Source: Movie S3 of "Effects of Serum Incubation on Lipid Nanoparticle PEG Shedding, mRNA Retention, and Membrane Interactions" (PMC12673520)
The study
The authors use fluorescence microscopy of single mRNA-carrying LNPs to test how 10% fetal bovine serum affects the particles and their interaction with a model endosomal membrane. No cells are filmed.

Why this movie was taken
To follow the PEG-lipid coat of individual LNPs over time. Half of the DMPE-PEG lipid carries the dye ATTO488, so each spot's brightness reports labelled PEG-lipid on one particle. LNPs are tethered by NeutrAvidin-biotin to PLL-g-PEG-coated glass in a flow channel and imaged at room temperature with epi-illumination. Left panel: pH 7.4 citrate-phosphate buffer only (control). Right panel: buffer switched to 10% serum at time 0. Both show the ATTO488 channel. The opening frame is labelled 'Reference particles only'; these are probably the liposome reference particles mentioned for the companion movie and excluded from analysis there. Later frames carry a clock in minutes, ending at 180 min. Scale bar 10 µm.

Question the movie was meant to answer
How does the ATTO488-PEG-lipid signal of individual LNPs behave over time, and does it differ between buffer and serum?

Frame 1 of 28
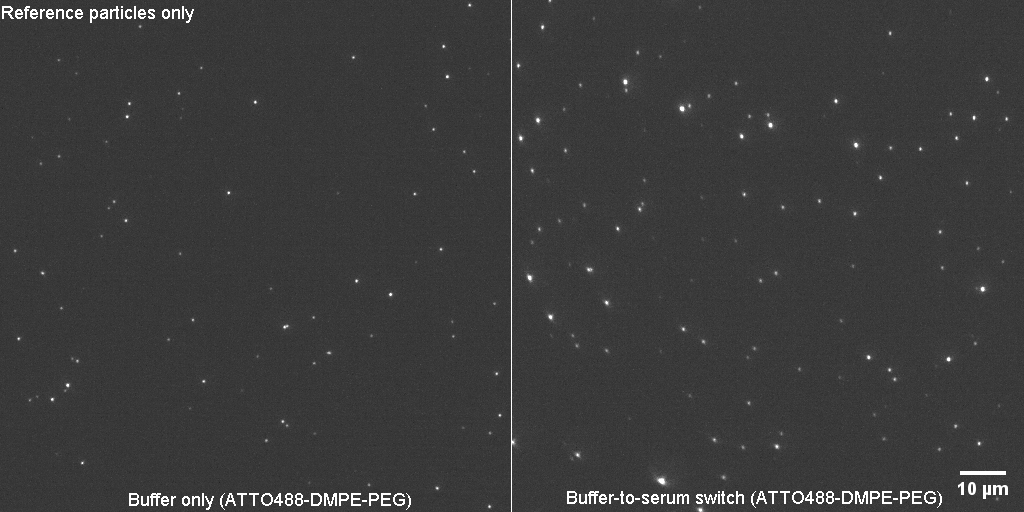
The system is a lipid nanoparticle (LNP), a lipid particle carrying mRNA, with a shell of DMPE-PEG. From other work, ionizable lipid holds the RNA in the core, and the PEG chains form a hydrated layer that keeps particles from fusing and limits protein binding. DMPE anchors each PEG with only two 14-carbon chains, so the molecule can leave the particle over minutes to hours. Serum can speed this up because lipoproteins and albumin take up shed lipid, and losing PEG generally opens the surface to proteins such as ApoE and to membrane contact. The experiment asks whether ATTO488-DMPE-PEG leaves tethered LNPs, and whether 10% serum makes it leave faster than buffer does. A fading spot would suggest PEG-lipid loss, though photobleaching or quenching could also dim it, which the buffer control helps to judge.

At this point no LNPs are being reported. The label identifies the scattered spots as reference particles, probably liposomes, already on the passivated glass before the LNPs are added. They vary widely in brightness, probably through differences in size and dye load or some clustering. The serum-side field holds more bright ones, before any serum, so that difference is a starting condition and not a response.

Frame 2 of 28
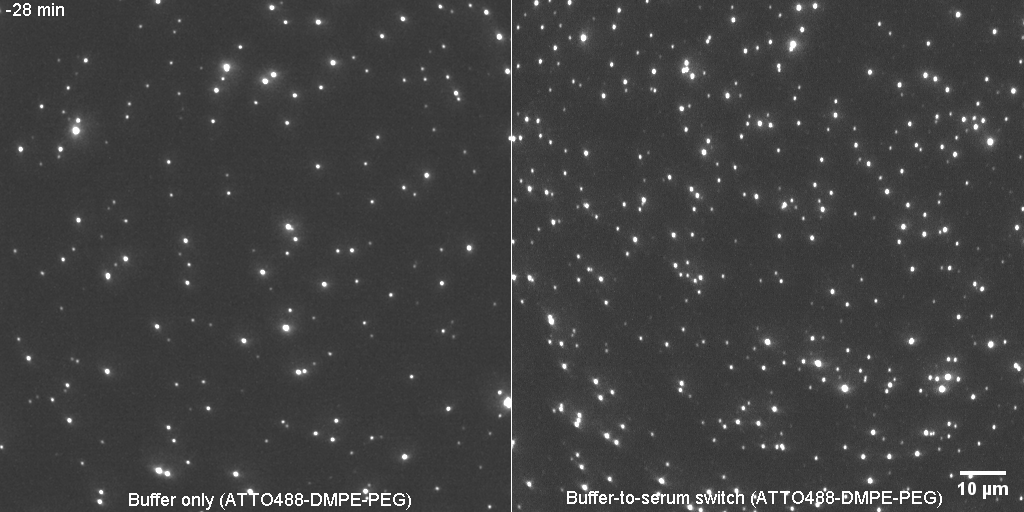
LNPs carrying ATTO488-DMPE-PEG have now been captured on the passivated glass, presumably through their NeutrAvidin-biotin tethers. Both fields hold many more spots than before, and many of the newcomers are brighter than the reference particles. Numerous reference particles are still in their original places in both channels, so the surface holds them firmly and the added signal comes from new arrivals.

The LNPs differ widely in brightness, which means they carry very different amounts of labelled PEG-lipid. Larger particles have more surface for PEG-lipid, and the brightest, haloed spots may be unusually large LNPs or several too close to resolve. Each particle therefore needs to be compared with its own starting signal.

At −28 min both fields are still in buffer. The denser capture on the serum side thus reflects loading or tether density, not serum. No PEG-lipid loss can be judged yet; this is the first LNP baseline.

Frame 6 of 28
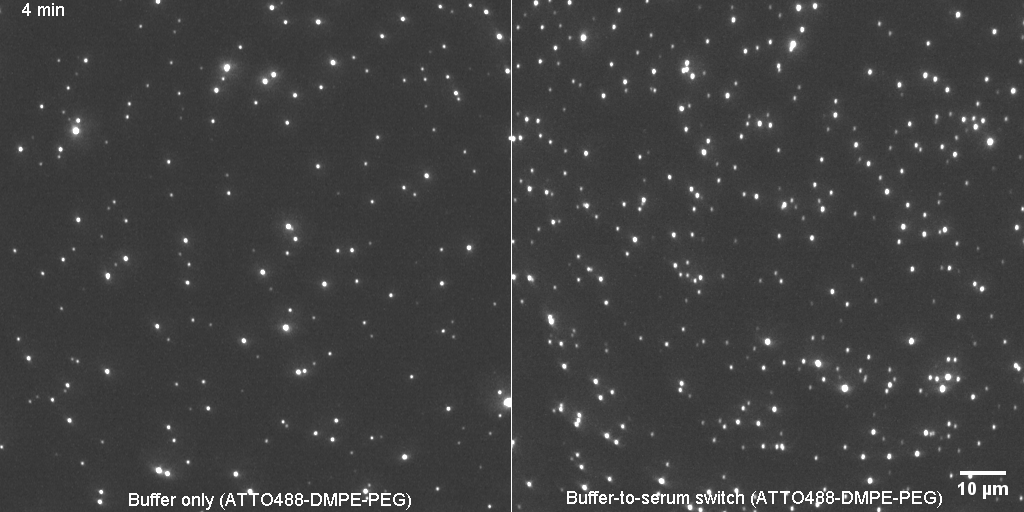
The LNPs keep most of their ATTO488-DMPE-PEG through the buffer baseline and the first minutes of serum. From −28 to −4 min, the same particles persist in both channels; the dimmer buffer-side LNPs, whose peaks are not clipped by the display, lose nearly a tenth of their signal, so a slow loss may already run without serum.

At 4 min, just after the switch, nearly all readily visible serum-side LNPs are still in place, though one of the brightest is gone, probably detached during the exchange. Most tethers therefore survive, and serum does not strip the coat at once. The weaker particles there look fainter and stretched in a common direction, reference particles included, which points to a small focus shift and not a change in particle shape. Focus is probably not the whole story: moderately dim LNPs have lost about 15% of their starting signal while reference particles have lost 3–9%, so PEG-lipid loss may have begun.

Serum proteins and lipoproteins have probably begun to contact the LNPs, but this label cannot show their binding. If they extract PEG-lipid one molecule at a time, the loss should appear as gradual dimming beyond that in buffer.

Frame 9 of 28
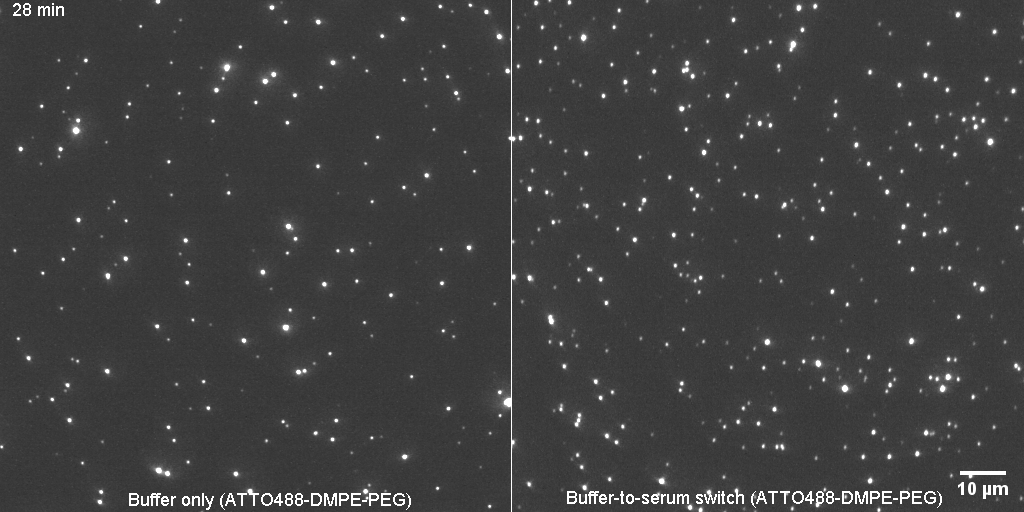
In serum, many LNPs are now losing ATTO488-DMPE-PEG signal quickly while staying tethered. By 28 min, LNPs dim enough to measure without display clipping hold only about half of their pre-serum signal, against about 85% at 4 min. Comparable LNPs in buffer fall much less, to about 80%, so a slow loss also runs without serum. Reference particles beside the dimming LNPs keep roughly 85–90% of their signal, so neither blur nor a field-wide fall in illumination explains the drop; bleaching is also unlikely to explain it if the channels were lit alike.

The gradual, partial decline fits PEG-lipid leaving one molecule at a time, probably taken up by lipoproteins or albumin, rather than whole particles detaching or bursting. From other work, lipoproteins and membranes act as a sink for shed PEG-lipid [PMC13676829]. Dye quenching by a growing protein layer remains possible. The brightest spots look almost unchanged, but most are clipped in the display, which hides loss; fewer serum-side LNPs now reach that limit, so bright particles are fading too.

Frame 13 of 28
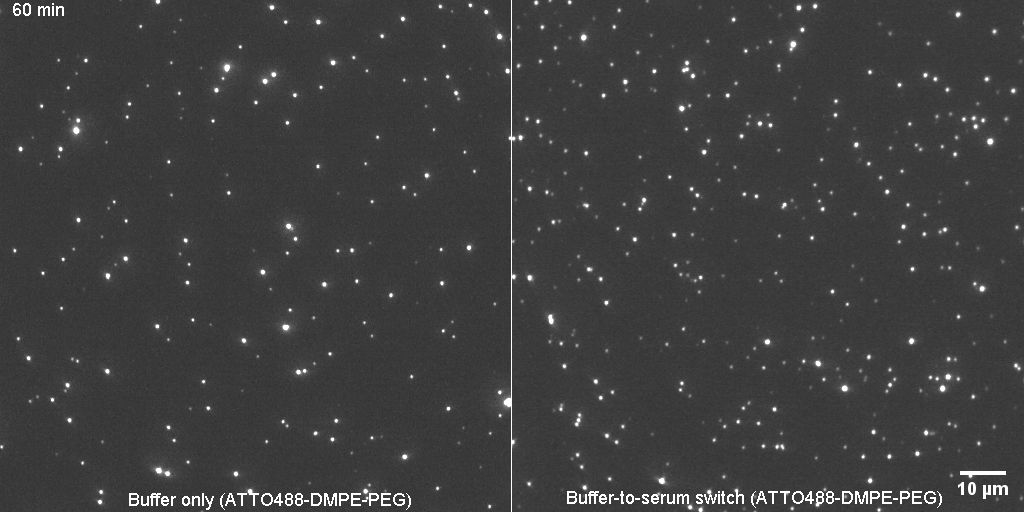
The LNPs in serum keep losing ATTO488-DMPE-PEG signal, with no sudden phase. Between 28 and 60 min, the dimmer measurable particles fall from about half to a third of their pre-serum signal, and some of the faintest approach the background. Bright LNPs that have dropped out of display clipping lose about a quarter over the same half hour, so the loss is not limited to small particles. Nearly all visible LNPs stay in their earlier positions, and serum-side reference particles hold their signal, so detachment, breakdown and focus do not explain the trend. Dimmer buffer-side LNPs lose about a tenth more, which spontaneous PEG-lipid release or slow bleaching could cause. Two buffer-side LNPs vanish abruptly, by 44 and 60 min; these sudden losses probably mean detachment and look unlike the gradual fading.

An hour in serum therefore leaves many LNPs with reduced but detectable label. This fits a coat that thins step by step, probably as single DMPE-PEG molecules leave and serum lipoproteins or albumin take them up, which would limit their return. Some PEG-lipid may leave more slowly, but brightness alone cannot separate this from dye quenching.

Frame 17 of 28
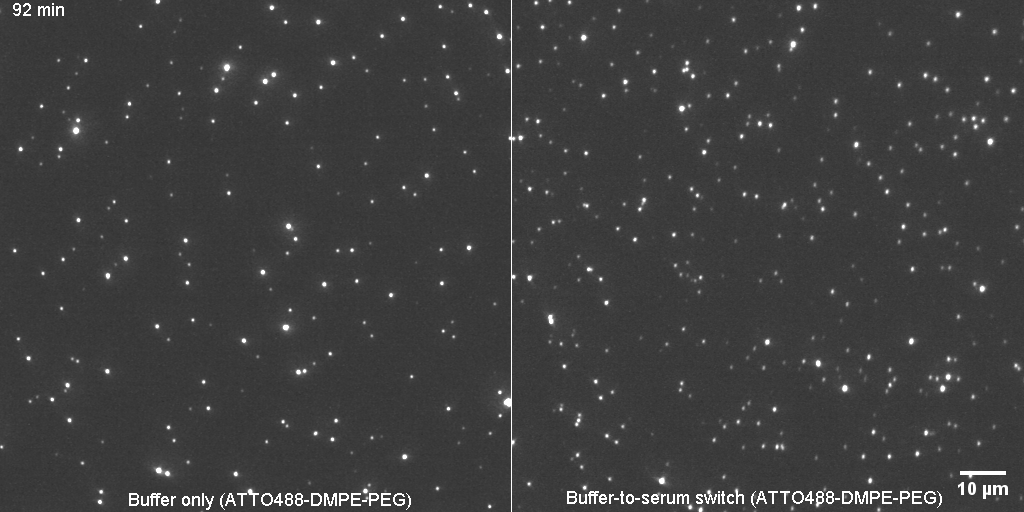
The LNPs in serum go on losing ATTO488-DMPE-PEG, more slowly than just after the switch but without stopping. Between 60 and 92 min, bright serum-side LNPs that are no longer clipped by the display lose about a fifth of their signal, and the dimmer ones fall from about a third to a quarter of their pre-serum level. They look a little stretched in a shared direction from about 76 min, but reference particles in the same field keep their total signal, so defocus does not account for the loss. Buffer-side LNPs lose about a tenth, although most bright ones look unchanged because they remain clipped. One serum-side LNP disappears abruptly by 84 min, probably by detaching; nearly all others stay in place.

Such slowing would be expected if PEG-lipid leaves by single-molecule escape, because fewer molecules remain to leave as the coat thins. The fractional rate also falls slightly, so the remaining PEG-lipid may be held a little more firmly. If quenching by adsorbed protein caused the dimming instead, a gradually filling protein layer could give a similar slowdown, so this label alone cannot decide between them.

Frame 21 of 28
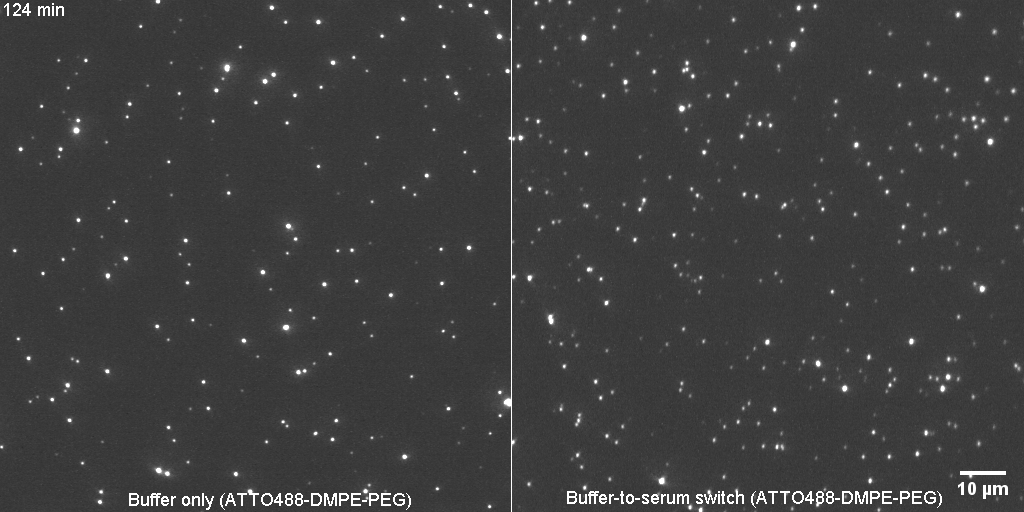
The LNPs in serum are still losing ATTO488-DMPE-PEG from 92 to 124 min: bright ones that are no longer clipped drop by about 16%, and every one measured ends dimmer. The dimmer LNPs now hold roughly a fifth of their pre-serum signal. Each step is small enough to escape the eye, yet serum-side reference particles do not fall with the LNPs. Buffer-side LNPs also decline, by about 13% among the dimmer ones, and stand near 57% of their start. The serum effect is therefore now mainly the gap opened earlier, with loss from here only modestly faster than in buffer.

The fast early loss thus gives way to a slower one and not to a fixed remainder. An easily released fraction is probably largely spent, while what is left escapes slowly with or without serum. From other single-particle work, about 70% of PEG-lipid remained on LNPs after 3 h in flowing saline [PMC13676829], so slow loss in buffer is plausible here; bleaching of LNP dye may add to it.

The tethers outlast the label loss. Their lipid anchors are probably held more firmly than DMPE-PEG, or several hold each particle.

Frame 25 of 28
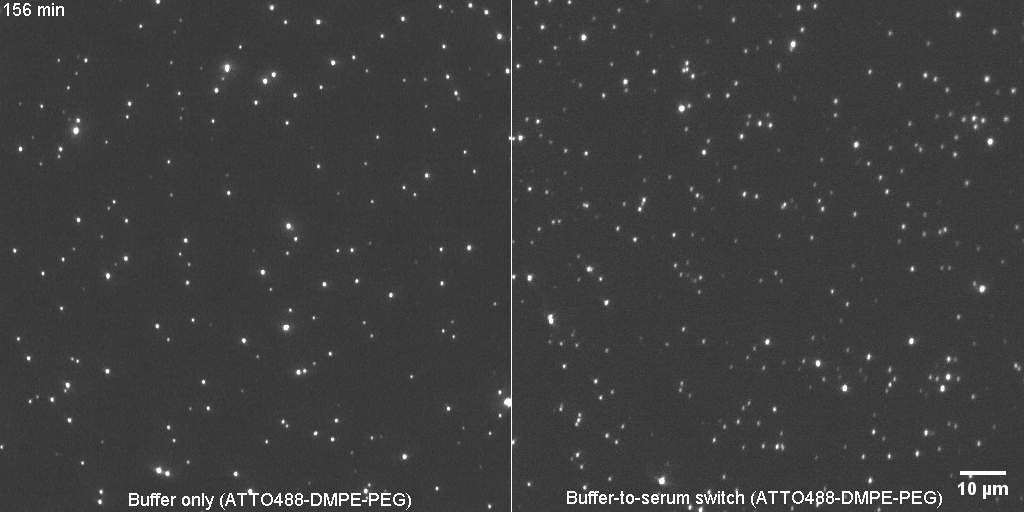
The LNPs in serum remain in the slow phase: between 124 and 156 min, bright ones no longer clipped lose about 14% of their ATTO488-DMPE-PEG signal, and all those measured decline. Dimmer LNPs change little from a level already below a fifth of their start. Nearly all stay in place, with no burst of loss or wave of detachment. Buffer-side LNPs lose about 5%, close to the limit of measurement. Serum-side reference particles stay level although slightly stretched by imperfect focus, so the drift in LNPs is real.

This argues against a completely fixed remaining pool and suggests that some DMPE-PEG still escapes slowly. Serum lipoproteins and albumin should still be able to take it up, so slow release from the particle probably limits the rate more than a lack of acceptors. Slow rearrangement of adsorbed protein that quenches the dye could produce an equally small change. Bleaching is a weaker explanation, because the reference particles do not fade; that argument assumes their dye is about as stable as the label on the LNPs.

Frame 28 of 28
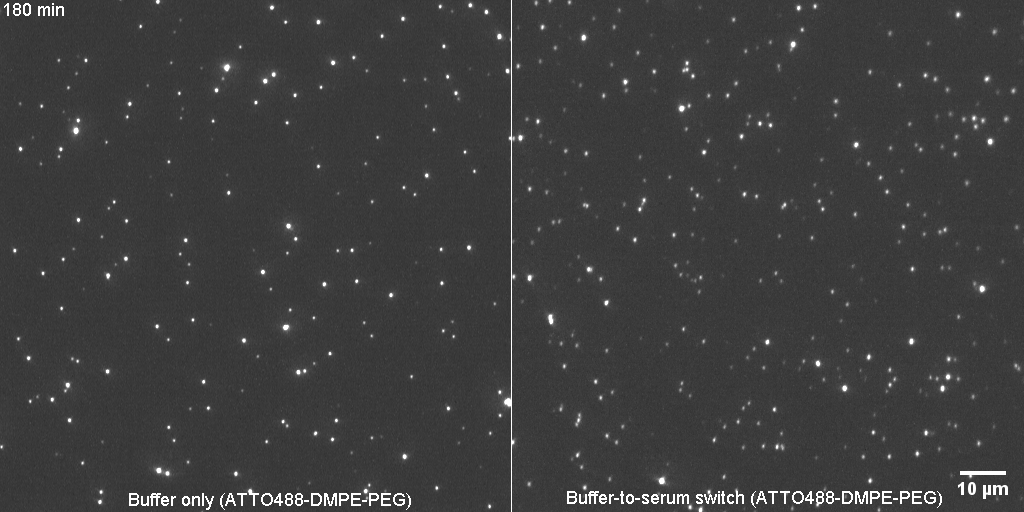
The LNPs in serum end the three hours still losing ATTO488-DMPE-PEG slowly: bright ones no longer clipped drop by about a tenth between 156 and 180 min, and most of those measured decline. Dimmer buffer-side LNPs lose about 7%, so the two conditions now differ little in rate although they differ greatly in label left.

Over the whole movie, dimmer measurable LNPs keep about half of their label in buffer but only about 15% in serum. The serum loss is steepest in the first half hour and then slows without a clear plateau. Reference particles in serum end near their starting signal, and those in buffer brighten by roughly half, so general dimming of the field does not explain either LNP decline. The buffer-side gain might be PEG-lipid released from LNPs inserting into the liposomes, but nothing here tests that.

This fits shedding that is fast for an easily released fraction, probably taken up by serum lipoproteins or albumin, and slow for the rest. Quenching by adsorbed protein remains possible for the serum difference. Confirming shedding would need a test for quenching, and measurements on the brightest LNPs without display clipping.

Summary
Lipid nanoparticles (LNPs) hold mRNA in a lipid core under a coat of DMPE-PEG. From other work, its short 14-carbon anchors let this lipid escape, and serum lipoproteins or albumin can take it up. ATTO488 reports the labelled coat on each tethered particle.

Reference particles sat on the surface before LNPs were captured, and LNPs with widely varying label were in place by −28 min. In buffer, label declined slowly throughout; dimmer LNPs, measurable without display clipping, kept about 80% at 28 min and about half at 180 min. After the serum switch, comparable LNPs kept about 85% at 4 min, half at 28 min, a third at 60 min and about 15% at 180 min. The loss slowed but did not clearly level off. Nearly all readily visible LNPs stayed in place; a few in either condition vanished abruptly, probably by detaching. Reference particles in serum stayed near their starting signal.

Because dimming was gradual and most particles stayed put, DMPE-PEG probably left molecule by molecule, quickly from an accessible fraction and slowly from the rest.

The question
The movie answers this largely. ATTO488-DMPE-PEG signal falls on LNPs in both conditions, but much faster and further in serum. Frames 6 (4 min), 9 (28 min) and 13 (60 min) show the steep serum decline; frames 17 (92 min), 21 (124 min), 25 (156 min) and 28 (180 min) show slower continuing loss, with the buffer side as control. By the last hour the fractional loss in serum is only modestly faster than in buffer. Frame 2 shows that denser serum-side capture preceded serum. The size of the loss is less certain for the brightest LNPs, because most start clipped in the display and so look steadier than they are, especially in buffer. Dimming also cannot by itself separate PEG-lipid shedding from dye quenching by adsorbed protein.

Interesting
Reference particles, probably liposomes, keep their signal in serum while neighbouring LNPs dim, including reference particles that are not clipped. This argues against a field-wide loss of illumination or focus and suggests that loss depends on particle type or anchor. Confidence is good for the observation and low for the cause, since their dye and anchor are not stated. Labelling both particle types with the same PEG-lipid would test it.

Reference particles in buffer brighten by roughly half while LNPs there dim. Released DMPE-PEG may insert into the liposomes, and serum acceptors would then compete for it. Confidence is moderate for the rise and low for the cause, as image scaling could contribute. Liposomes imaged without LNPs, or LNPs with unlabelled PEG-lipid, would test it.

Dimming looks uneven by eye, because the brightest LNPs seem to change least. Once bright serum-side LNPs leave clipping, they keep about 36% of their 28-min signal at 180 min, close to the roughly 30% kept by dimmer ones. Most of the apparent difference therefore comes from display clipping, and dependence on particle size is not shown. Shorter exposures plus a separate core-lipid label would test it.

